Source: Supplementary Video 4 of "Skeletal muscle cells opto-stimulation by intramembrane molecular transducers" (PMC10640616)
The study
The authors grow C2C12 mouse skeletal muscle cells on silicone (PDMS) films printed with lines of fibronectin, let them fuse into multinucleated myotubes over about ten days, and load the membranes with Ziapin2, a light-sensitive azobenzene molecule. They test how the cells behave under pulses of light or electricity.

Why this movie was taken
It is a test on a larger, free-standing sample rather than single myotubes. The PDMS film with its myotubes was made on a temperature-sensitive sacrificial layer (PIPAAm), which lets the double layer detach from the glass. The sample was stimulated with light at 1 Hz, 59.3 mW/mm², and viewed with a 4x objective; the methods give a 470 nm LED, 200 ms pulses and room temperature. The view is a single greyscale panel, apparently transmitted light, with no fluorescent marker mentioned. Scale bar 2 mm. No clock is printed; the frame interval and the timing of the light within this clip are not stated.

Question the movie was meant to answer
Does the free-standing sample move during the light protocol, and if so, where and with what timing?

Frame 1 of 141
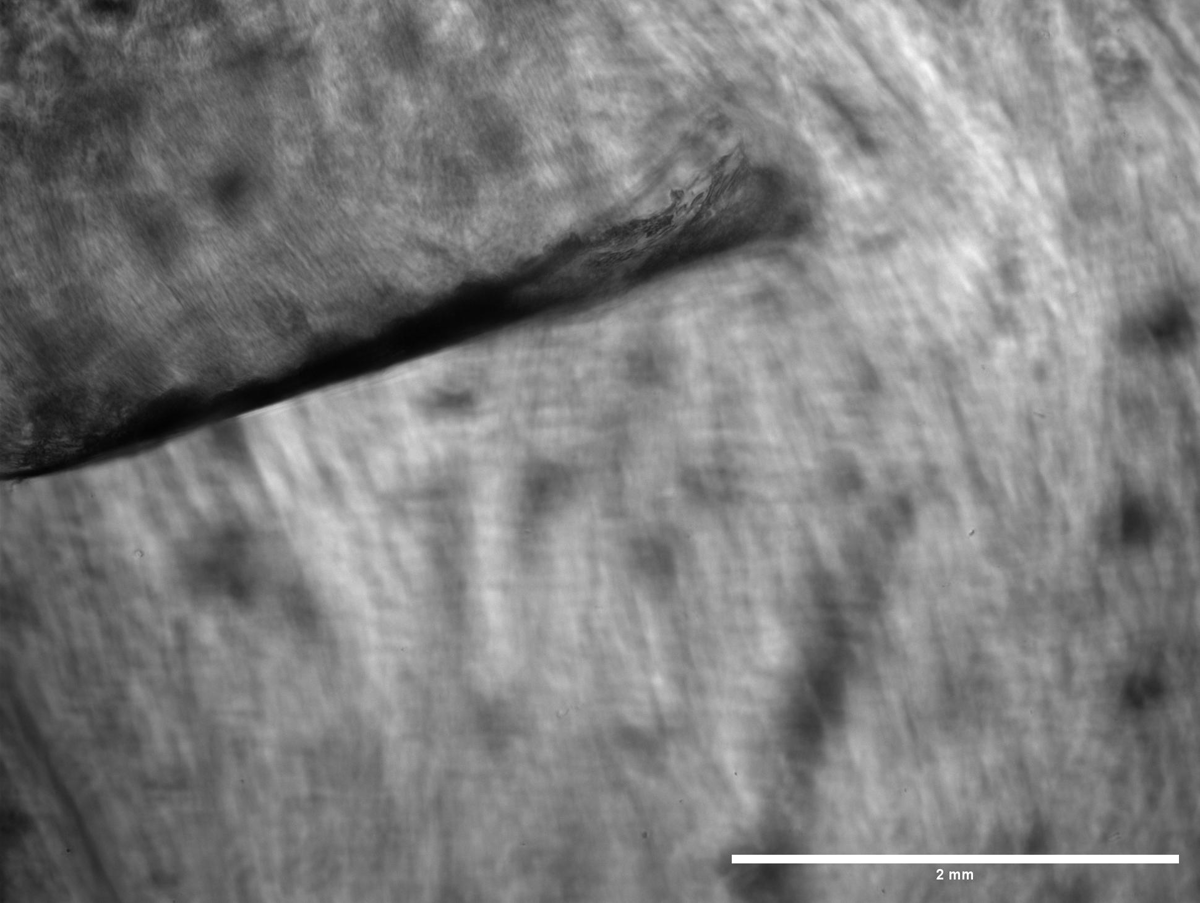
The sample is a thin sheet of muscle: C2C12 myotubes, each fused from many myoblasts, lie side by side on a soft PDMS film whose fibronectin lines guide their alignment. In skeletal muscle generally, a membrane action potential triggers calcium release from the sarcoplasmic reticulum, and calcium lets myosin pull on actin. Aligned myotubes that fire together should add their forces and bend or shorten a film no longer held by glass. Ziapin2 is meant to supply the trigger. In other cells it sits in the plasma membrane and thins it in the dark; light isomerises it, the membrane relaxes and its capacitance falls, giving a brief hyperpolarisation followed by a depolarisation that can reach firing threshold. The test is whether 1 Hz light pulses make this whole tissue move in step.

The fine parallel grain above the dark band fits aligned myotubes, while the coarser, blurred streaks below suggest tissue or film at another depth. The film is therefore not flat. The dark band is probably a fold or curled edge seen through its thickness, perhaps shaped by detachment and resting cell tension. A single frame cannot show contraction, nor whether the light is on, so this shape is the reference for any later movement.

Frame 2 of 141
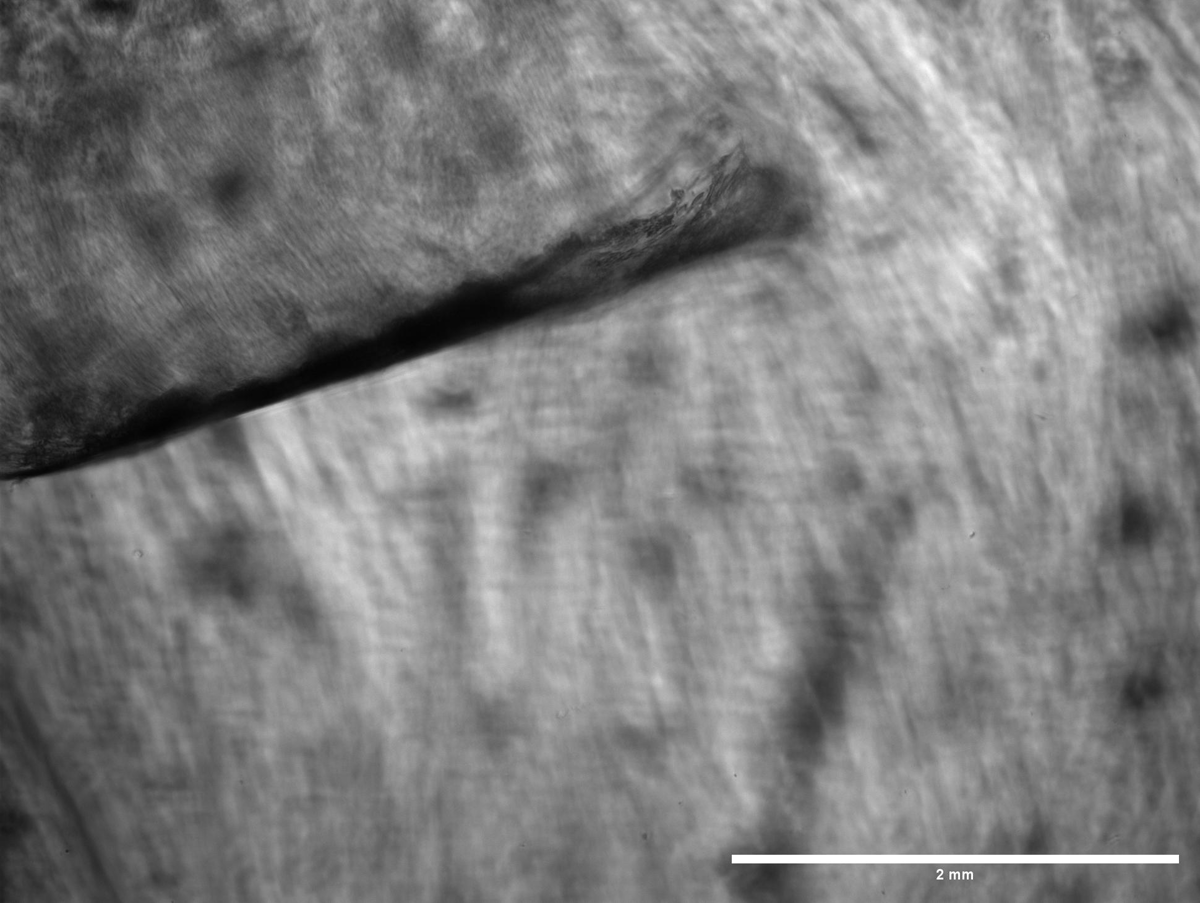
The muscle sheet holds its resting shape over this interval: the folded edge, its ragged tip and the myotube grain on either side all stay in register with the first frame, with no shortening or bending that I can resolve. The myotubes are therefore either not contracting or pulling too weakly or too locally to move the film at this magnification.

That does not count against light-triggered contraction. At 1 Hz with 200 ms pulses, the cells would spend most of each second in the dark, and a twitch also needs time to build after the membrane fires, so two neighbouring frames could easily fall between beats. Whether a pulse arrived here is unknown. The steadiness is still useful: the free film is not visibly drifting in the medium from one frame to the next, so a later displacement that repeats and recovers would be easier to attribute to the muscle.

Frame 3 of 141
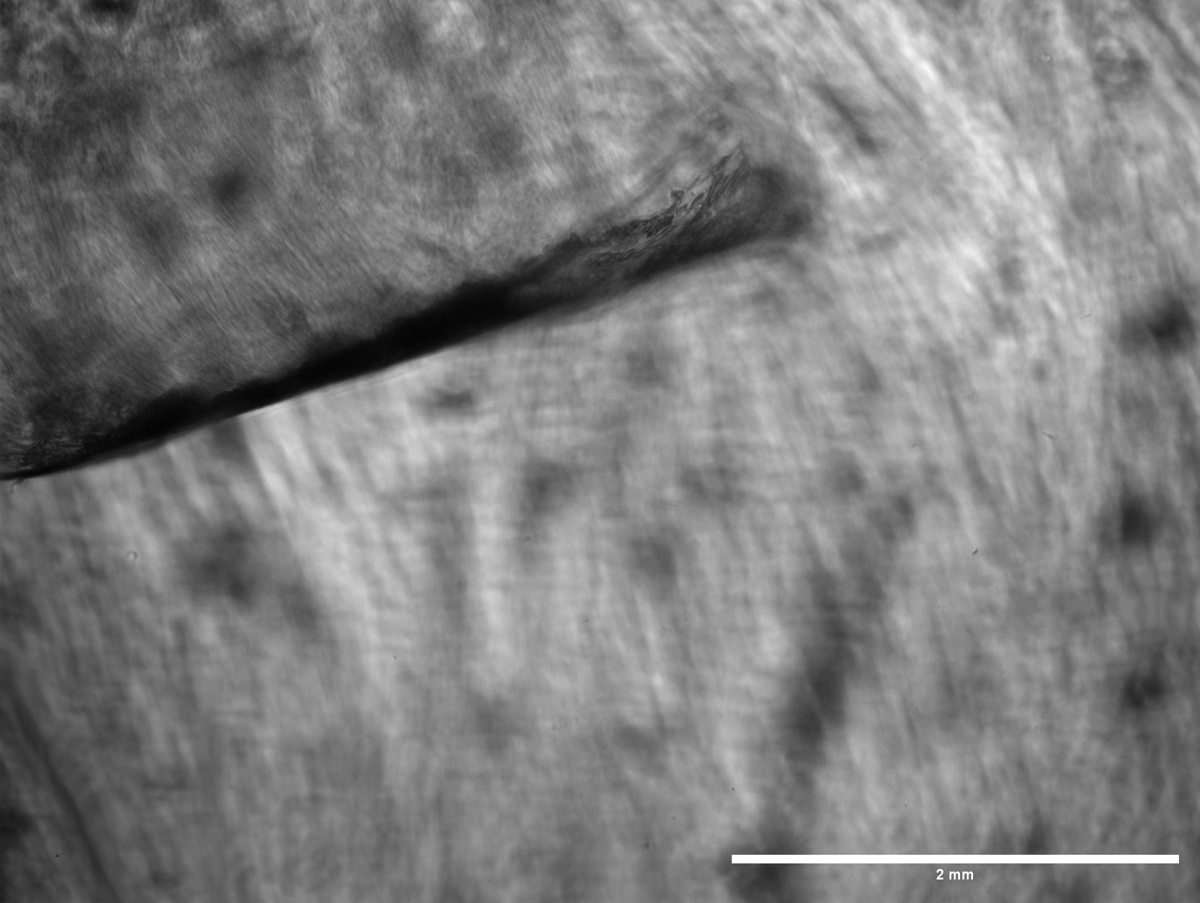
The muscle sheet is still at rest: the folded edge, its ragged tip and the myotube grain on both sides keep their positions, so no contraction strong enough to bend or shorten the film shows over this interval. A few loose particles in the medium do shift while the tissue stays put. Time is therefore passing between these frames, and whatever fluid motion carries the particles is too weak to drag the film visibly.

The myotubes may simply be between light pulses, or not yet stimulated. They could also be firing without moving the sheet, because scattered twitches would be resisted by the elastic PDMS and by neighbouring cells that stay relaxed. The frames cannot separate these possibilities, since neither membrane voltage nor calcium is reported here.

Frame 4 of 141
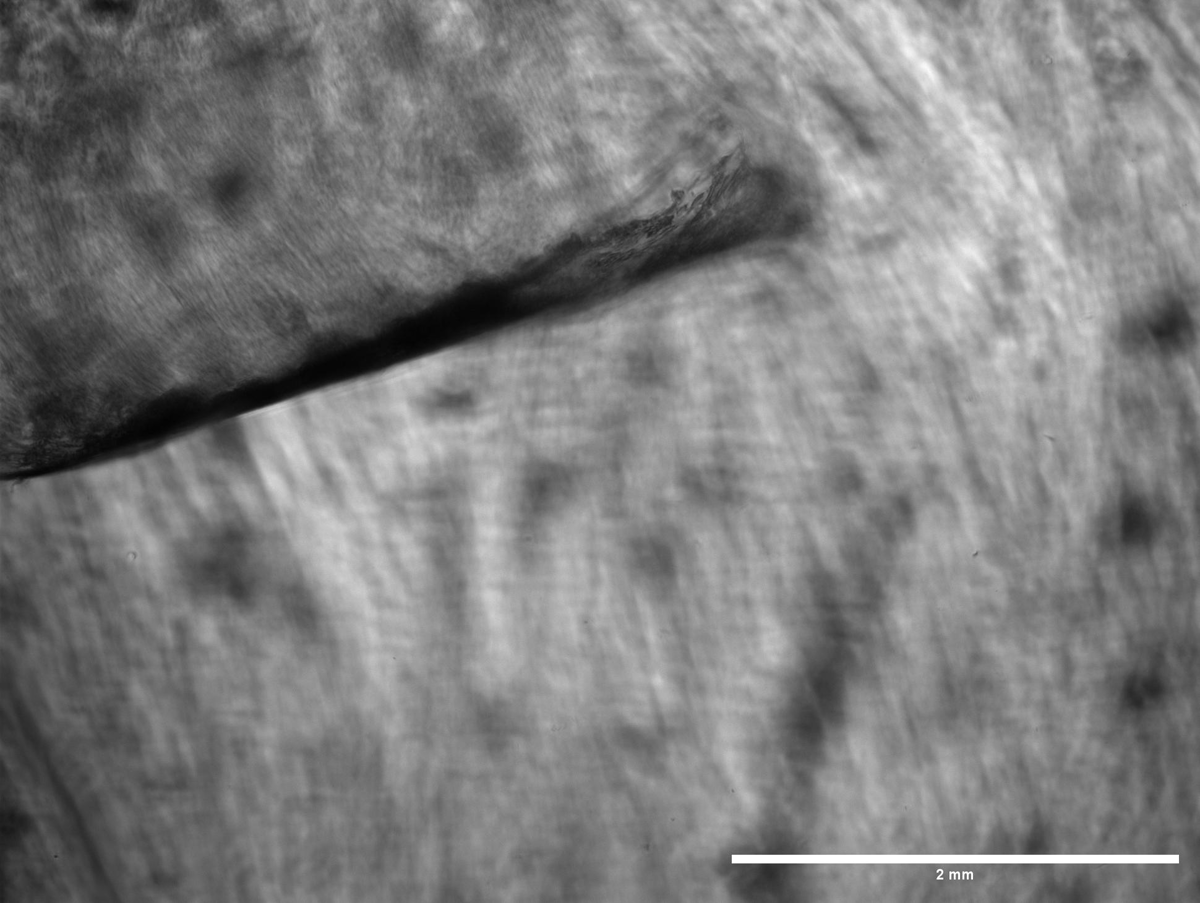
The muscle sheet stays at rest for another interval. The folded edge, the frayed tissue along its tip and the aligned myotube grain beside it all keep their positions, so the myotubes produce no shortening or bending that can be resolved here. The free tip is a useful place to watch: with no glass holding it, it should probably yield to a small net force more readily than the flatter sheet, yet it neither curls further nor relaxes open.

Whatever tension the cells carry is therefore balanced by the elastic film for now. Four matching frames give a steady baseline, but without the frame interval or light timing they cannot show whether the cells are unstimulated, between pulses, or responding too weakly to move the PDMS.

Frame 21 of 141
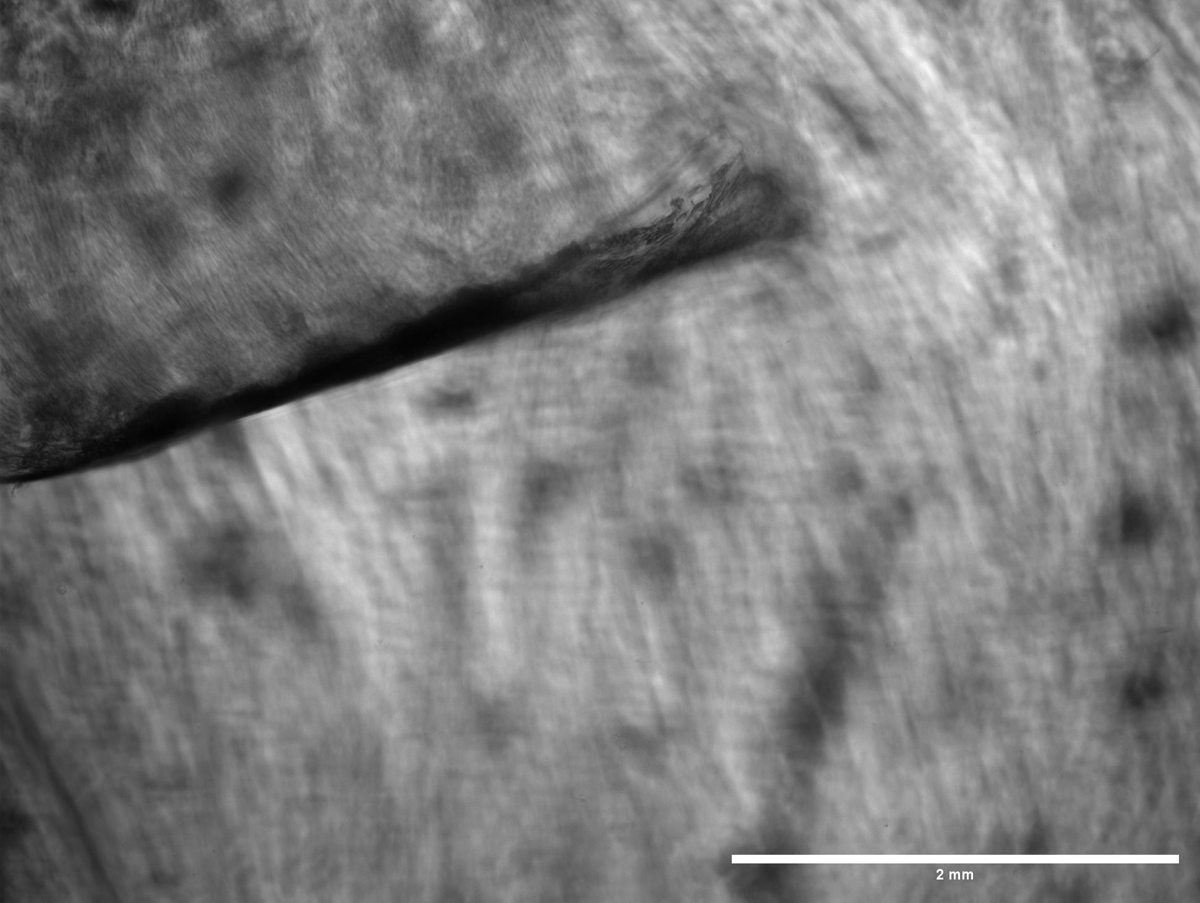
The muscle sheet has started to twitch. It stays without a beat through frame 15; by frame 16 the fold has jumped toward the neighbouring blurred tissue, and from frame 17 it beats about 25 µm further in that direction and returns. The blurred tissue does not move, so this is motion of the free film rather than a jog of the whole sample. Many myotubes probably contract together: calcium released into them lets myosin pull on actin, then calcium reuptake and the stretched PDMS restore the sheet.

The jump at frame 16 is separate from the beats, because it is not undone between them. The whole fold now rests roughly 12 to 25 µm from its earlier position, with one of the largest shifts at the ragged tip. The myotubes beside the fold shift only a few micrometres in the step but travel with the fold in each twitch, so the step is probably the free edge slipping or settling rather than a small held contraction. What released it is not shown.

Beats sampled at frame 17 and at frames 19 and 20 put the rhythm at nearly three frames. A repeating twitch that begins abruptly after a quiet period fits paced stimulation, but without the light timing, spontaneous twitching or a direct effect of light on the film remains possible.

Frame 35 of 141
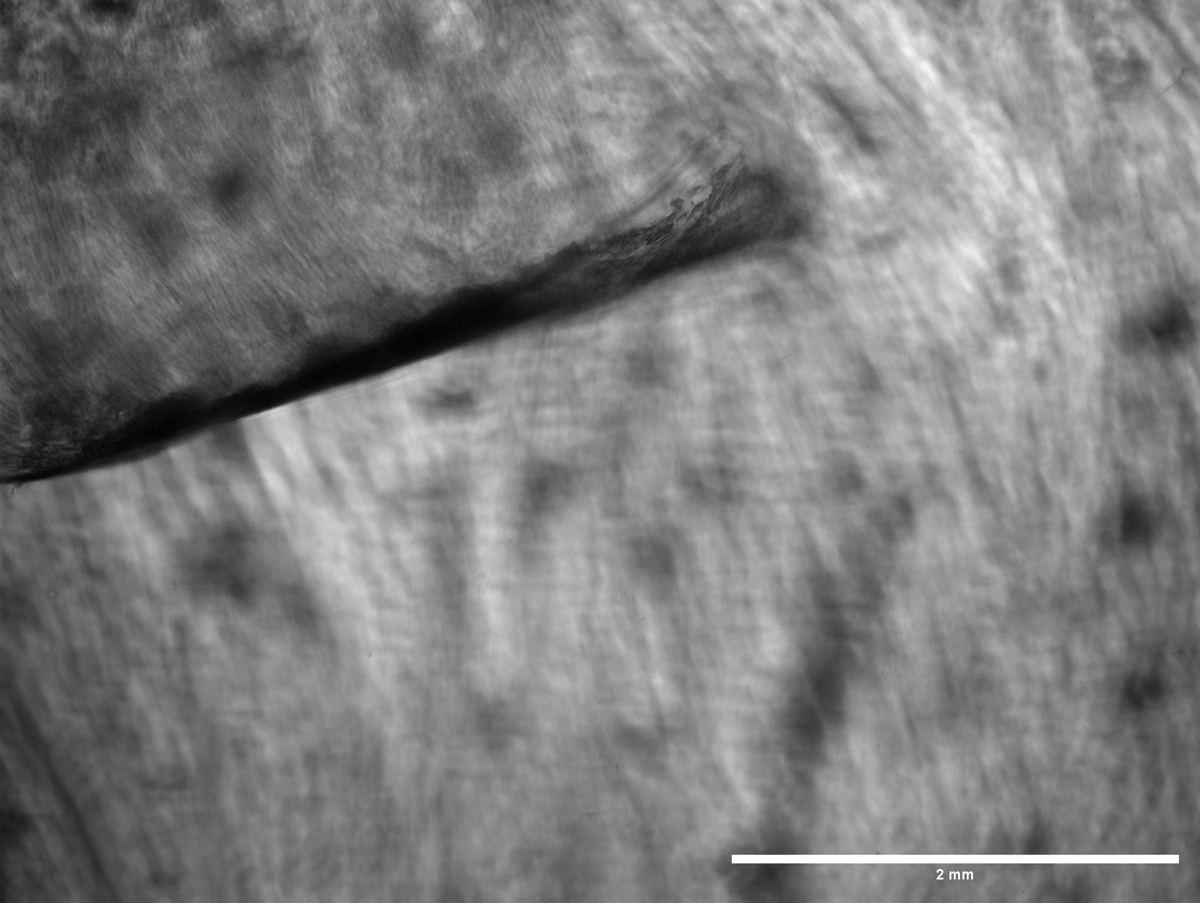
The muscle sheet keeps twitching and relaxing without visible change in its resting state. The fold again moves toward the neighbouring blurred tissue by roughly 40 µm, is displaced in only one frame, and is back by the next, while the blurred tissue stays nearly still. Between beats the fold and its ragged tip rest where they did at frame 21, so the myotubes are not building up sustained contraction. Calcium is probably cleared and cross-bridges released before each new trigger, while the stretched PDMS pulls the sheet back.

The small offset noted at frame 21 has not visibly grown, which favours a settling step over progressive creep. Similar beat size also gives no sign of fatigue yet, though one frame per twitch could miss the true peak. If the three-frame rhythm is the 1 Hz pacing, frames are about a third of a second apart, leaving ample time for relaxation. Regularity supports pacing, but without light timing or an unloaded control it does not prove Ziapin2 is the trigger.

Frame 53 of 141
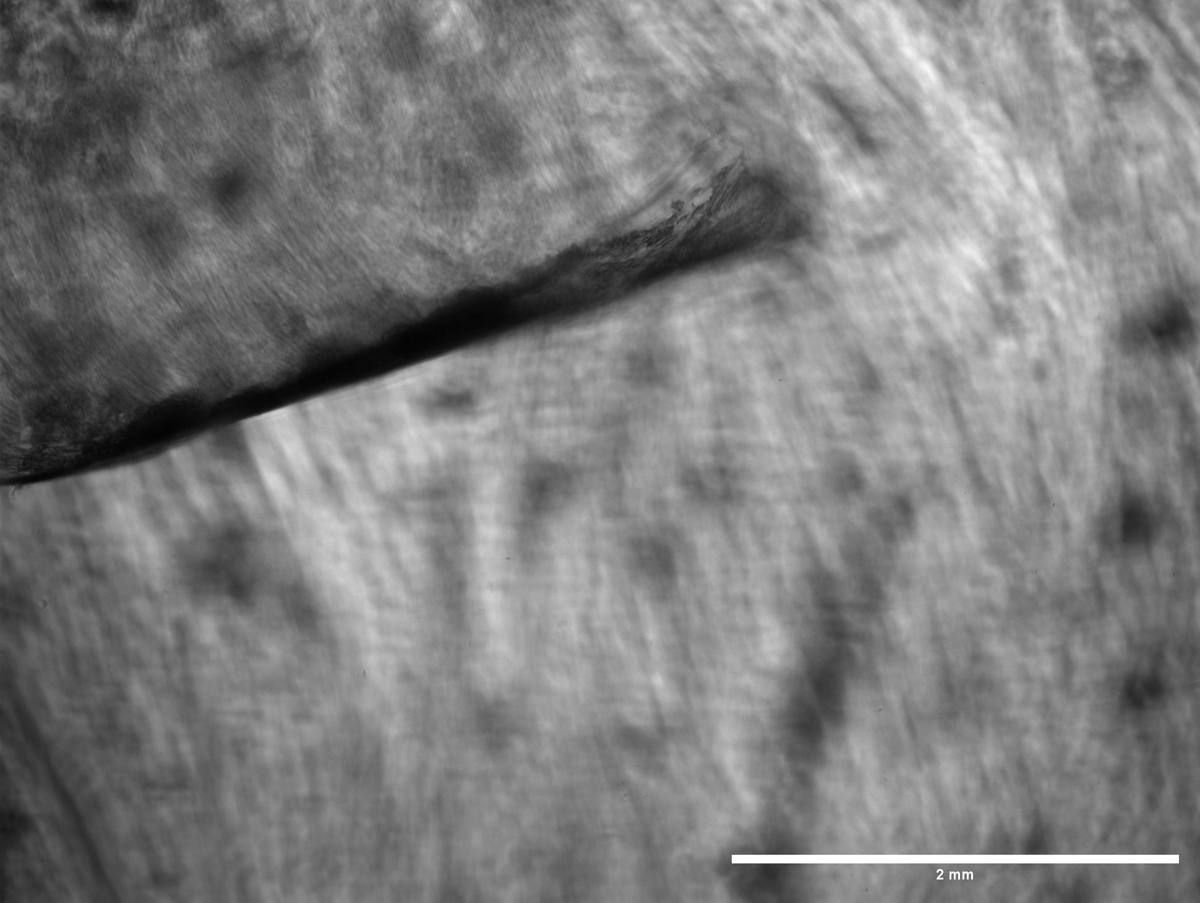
The muscle sheet is still twitching and returning to much the same rest shape, so the myotubes have sustained many cycles without visible tetanus, tearing or progressive curling. In the latest beat the fold again moves toward the blurred tissue, by roughly 30 µm, and recovers most of that distance by the current frame. The blurred tissue stays still, but the in-focus myotubes move with the fold: they shift about 20 to 25 µm even more than a millimetre behind it, and less near the ragged tip. A remaining offset of about 8 µm is probably incomplete relaxation. The beat looks smaller than before, but about three frames per cycle can miss the peak, so this is not evidence of fatigue.

This broad movement is informative because mature skeletal fibres, unlike heart cells, are not electrically coupled by gap junctions. A shared trigger such as the light pulse would explain it more readily than independent spontaneous firing. Two cautions apply. C2C12 cells are less mature, and while differentiating they do form connexin 43 gap junctions that pass dye (PMC5457768), so some coupling between myotubes is possible. The film could also be carried along as a unit when only some myotubes pull on it.

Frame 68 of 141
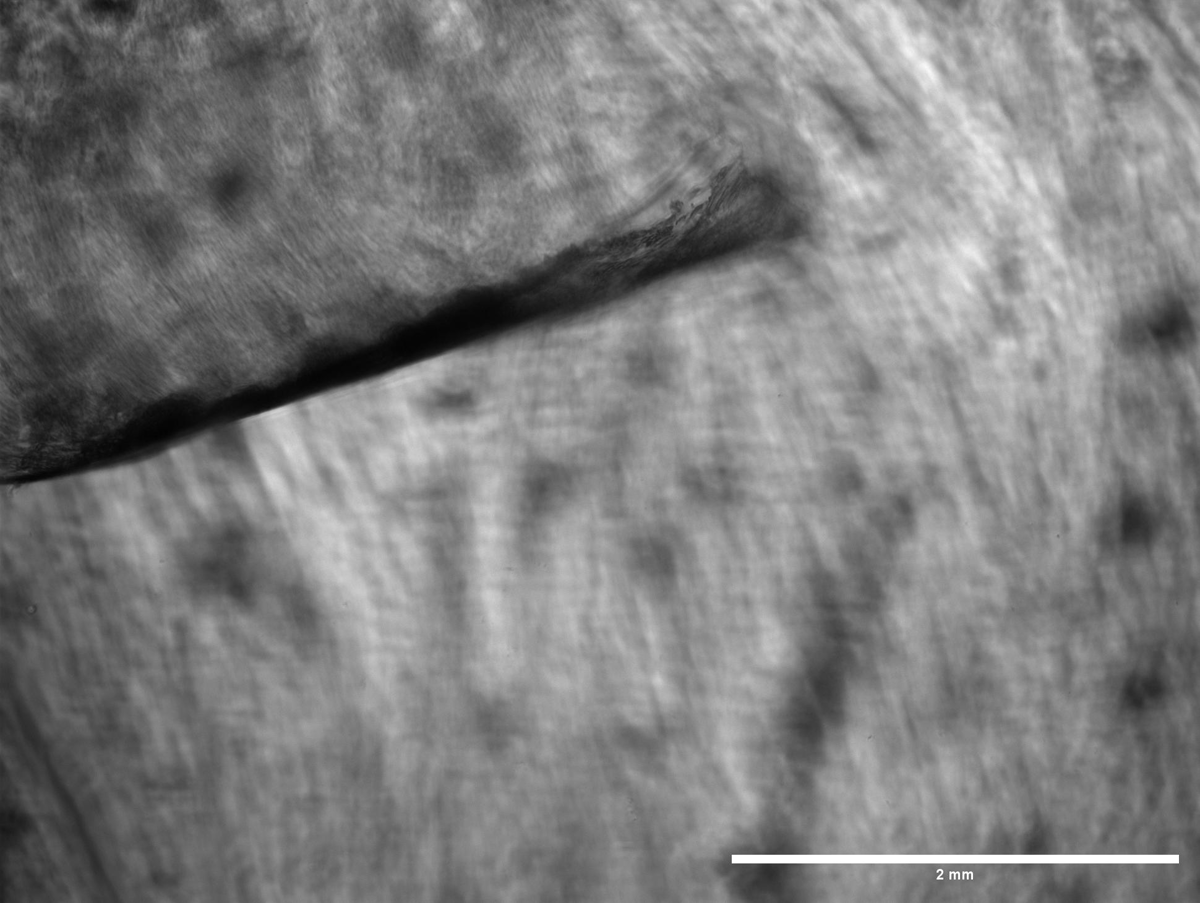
The myotubes still drive repeated twitches, and the sheet relaxes to essentially the same shape as at frame 53. In the latest beat the fold again moves about 40 µm toward the blurred tissue, in one frame only, and recovers by the next. This is close to the beat at frame 35, so the smaller one at frame 53 was more likely sampled off its peak than weakened by fatigue. Calcium handling and ATP supply are probably keeping pace with the beating.

The fine myotube texture beside the fold changes briefly at the peak, while the blurred tissue hardly moves. The film probably bends slightly out of the focal plane as well as sliding, as expected if cells on one face shorten against elastic PDMS, though motion blur could contribute. Full recovery shows that the deformation is elastic, with no growing contracture or detachment. It does not identify the trigger.

